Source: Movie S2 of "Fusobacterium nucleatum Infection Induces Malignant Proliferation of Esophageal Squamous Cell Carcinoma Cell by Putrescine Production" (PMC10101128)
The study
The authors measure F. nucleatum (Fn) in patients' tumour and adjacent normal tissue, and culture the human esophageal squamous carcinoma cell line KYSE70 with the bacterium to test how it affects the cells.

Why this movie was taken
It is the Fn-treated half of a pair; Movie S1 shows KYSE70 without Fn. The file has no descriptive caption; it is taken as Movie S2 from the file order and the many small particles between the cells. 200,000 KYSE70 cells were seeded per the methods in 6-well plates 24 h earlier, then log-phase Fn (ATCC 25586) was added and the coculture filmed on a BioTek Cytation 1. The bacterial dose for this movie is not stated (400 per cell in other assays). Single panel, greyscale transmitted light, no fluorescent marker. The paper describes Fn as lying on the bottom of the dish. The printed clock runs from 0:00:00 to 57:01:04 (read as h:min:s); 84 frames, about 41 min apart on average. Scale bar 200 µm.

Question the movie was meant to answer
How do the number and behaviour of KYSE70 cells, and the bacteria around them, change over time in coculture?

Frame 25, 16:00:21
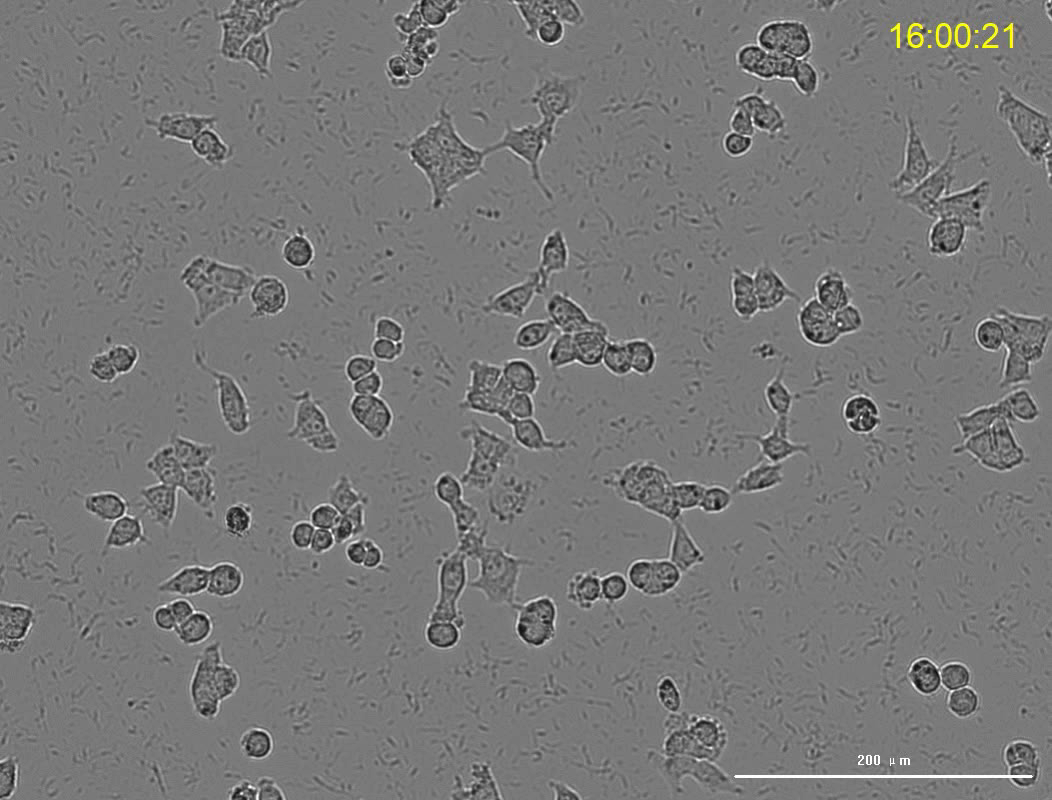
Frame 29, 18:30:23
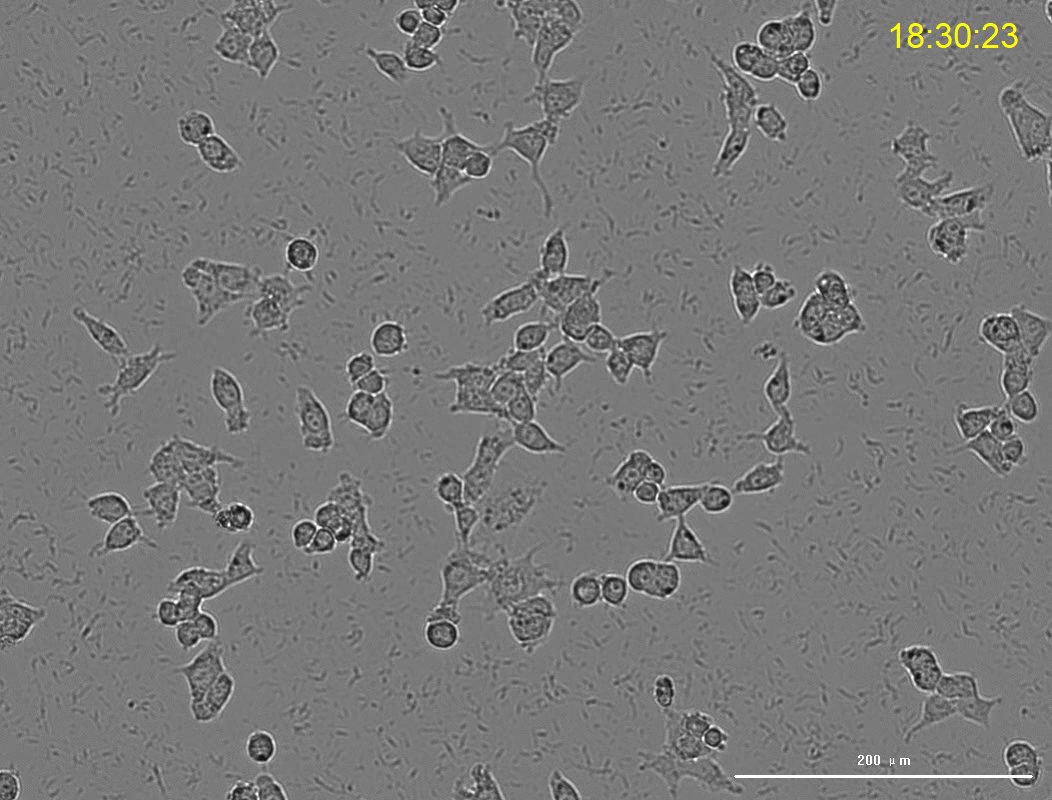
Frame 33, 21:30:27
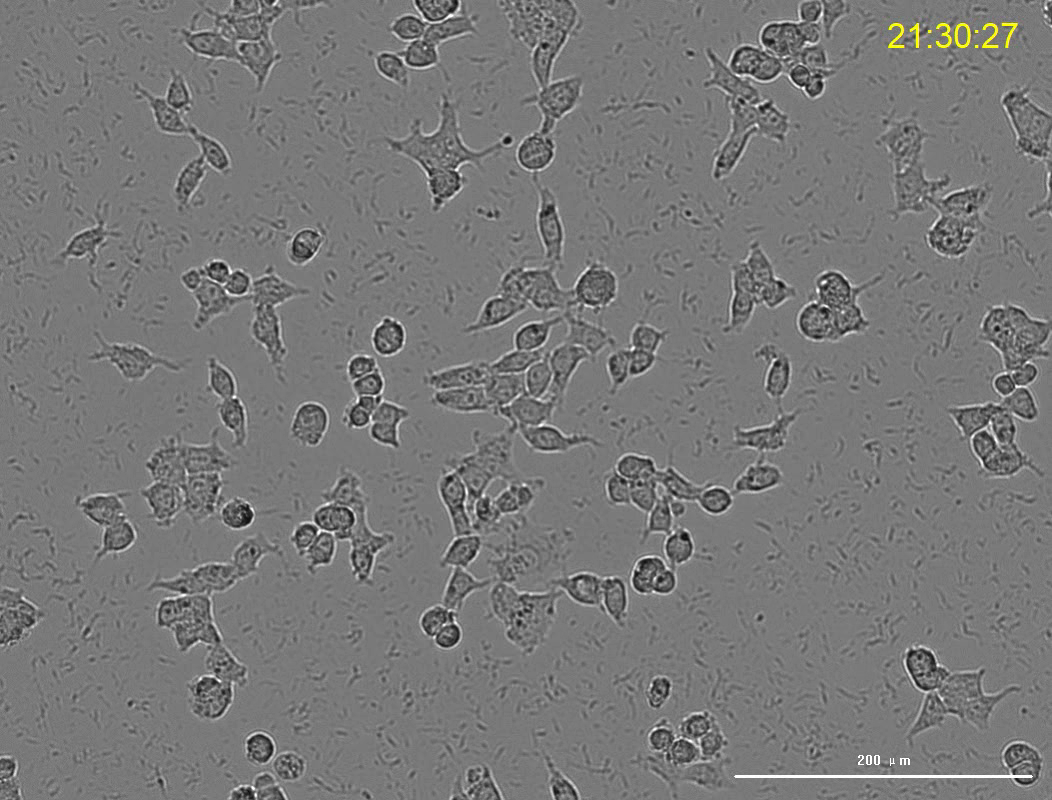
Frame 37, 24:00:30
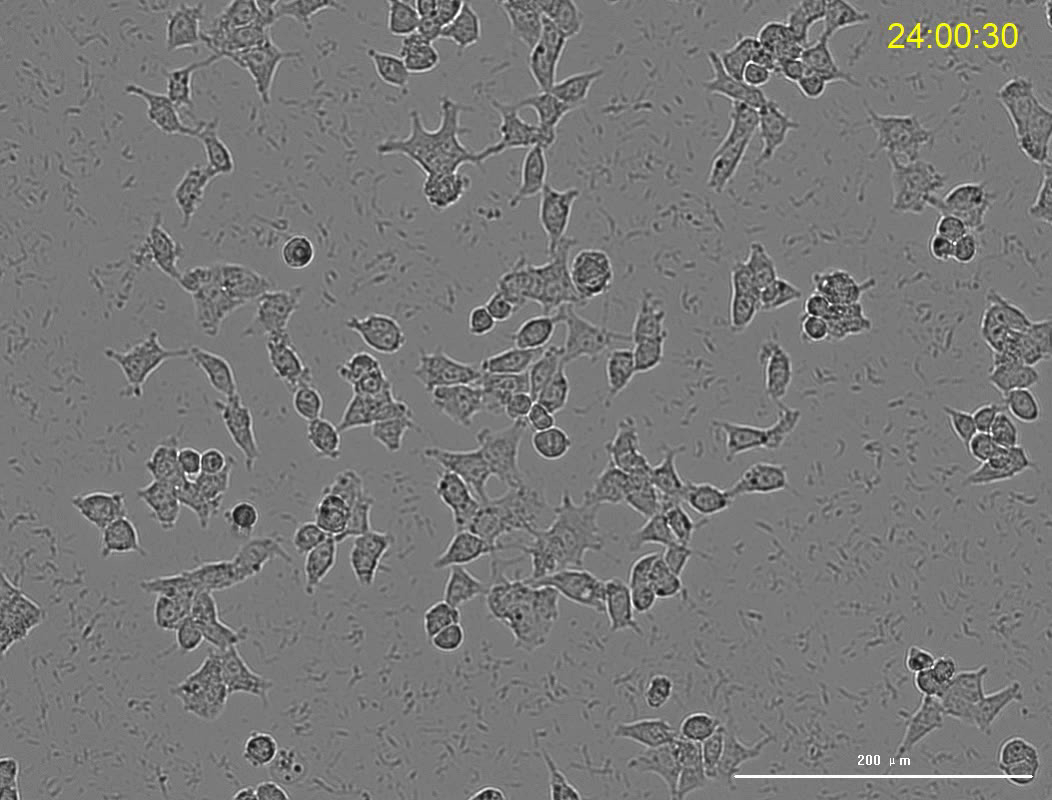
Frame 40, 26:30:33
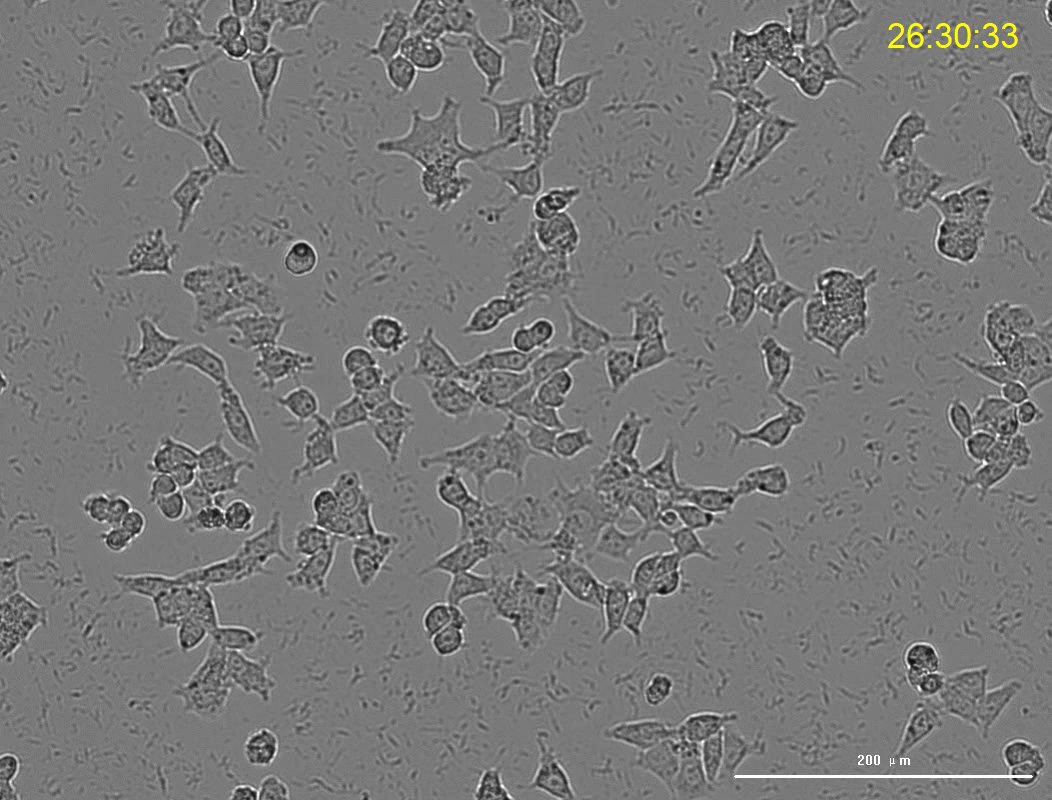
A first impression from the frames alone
A crawling tumour cell strips Fn rods from its path and piles them into a clump it carries. Seen: rod density on dish crossed by this cell falls (noted counts about 100 to 12 per 10,000 µm² between 18.5 and 35.5 h), while an uncrossed patch stays near 80-90. A beaded clump builds up on the cell. Known: migrating cells clear passive beads in a similar way. Inferred: the beads are rods, hauled by rearward actin flow or taken up. The tumour cell would then be redistributing the bacteria, not just living beside them.

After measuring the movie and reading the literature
Crawling cancer cells clear bacteria off the dish
In one film, dish that esophageal cancer cells crawl over and leave loses about two thirds of its settled bacteria (10 of 11 tiles), which the paper already notes in words; whether the cells then carry the bacteria as a clump is suggested by a few cells but not shown.

What cannot be tested comes first. The movie has no label, no depth and about 41 min between frames, and there is no killed-Fn or bead movie. Actin hauling, uptake and Fn-specific binding are therefore untested, and the results below come from one well.

KYSE70 cells crawl over a dish covered with settled Fn rods. The first reader saw one cell strip rods from its path and carry them as a clump. The stripping holds. I compared the same small tiles before and after a visit. From frame 20, 10 of 11 tiles that were crossed and left had fewer rods and 9 had lost at least half (52 rods to 16). Of 110 tiles not crossed in the next 20 frames, 2 lost half, and the total was steady (622 to 643). Later starting frames agree with fewer tiles, with 2 of 9 and 1 of 5 crossed tiles gaining rods. In the named area the count fell from 112 to 22 per 10,000 µm² between frames 29 and 48 while the neighbouring patch stayed near 110; two sister cells did this, not one. Rods elsewhere stay where they are, and the detector finds almost nothing in the bacteria-free movie. Hiding and general detachment do not explain it.

The clump is less sure. A beaded mass appears on the upper sister at frames 35-45 as rod lines beside it vanish. In shuffled crops I scored such a mass in 3 of 17 Fn crops and 0 of 20 without Fn. That is suggestive only: I recognised the named cell, one immobile cell supplies five crops, and 14 of 17 Fn crops lack it. Spot counts on cells do not differ from the control, but that test missed most rods added artificially. Cells might also knock rods loose without keeping them.

The source paper already says that Fn on the dish bottom 'disappeared along with the movement and division' of cells in this movie, and offers invasion, adhesion or swallowing. Fig 3B shows rods bunched at a cell's edge, Fig 3A rods inside; Figs 1, 2 and 4 do not address it. The nearest outside paper clears latex beads in the same geometry; hauling by actin flow is known for HPV-16. What remains new is the count with its uncrossed control, plus an unproven clump. Low novelty.

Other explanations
1) Rods hidden under cells, not removed (3%): against, dish is poor after the cell leaves and still so 9-40 frames later, 31-44 per 10,000 µm² for most visit lengths. 2) Rods detach or lyse everywhere (2%): against, 110 uncrossed tiles went from 622 to 643 rods. 3) Cells dislodge rods mechanically into the medium without keeping them (25%): not excluded; nothing here accounts for where the lost rods went. 4) The beaded mass is blebs, vesicles or retracting membrane (about 35%, for the clump only): no beaded mass was scored in 20 no-Fn crops under strict scoring, 1 in 20 under loose, but granular cells do occur without Fn. 5) Generic clearing of loose particles, with no Fn-specific binding: not excluded, compatible with the best explanation.

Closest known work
PMC10101128 (source; keyword passages and all figures opened): same movie, same disappearance, same adhesion or uptake reading. Left as new: counts with an uncrossed control, and the clump on a moving cell (unproven). PMC2195451 (passages opened): nearest outside paper; migrating cells clear 340 nm latex beads from their paths, seen in transmitted light. Same geometry; beads instead of bacteria. PMC2518865 (passages opened): HPV-16 hauled along filopodia and retraction fibres by actin retrograde flow; the proposed mechanism, for a virus. PMC3716708 (passages opened): adhering staphylococci removed from glass by phagocytic cells; same readout, other cells and bacteria. PMC3172284, PMC11402903 (abstract openings only): bacteria and U2OS cells competing for a surface; F. nucleatum adhesion and invasion in oral keratinocytes.

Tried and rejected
On-cell spot count: no Fn v control difference, but adding 20 rods per 1000 µm² raised it only by about 1, so it cannot decide. Automatic tracking and texture of the named cell: lost the cell; control texture values included an out-of-focus region. Reach of clearing beyond the cell edge: rod loss near cells is raised (0.24 at 6-9 µm, 0.09 far away), but new detections rise equally, so protrusion miscounts explain it as well; not claimed. Detections rising just before a cell arrives (68 to 90): probably protrusions counted as rods. Crossed dish under long visits (21-80 frames) was not clearly low (76, 45, 69, 23 per 10,000 µm²; 10-26 rods each): too few rods, but against a simple 'longer visit, cleaner dish' rule.

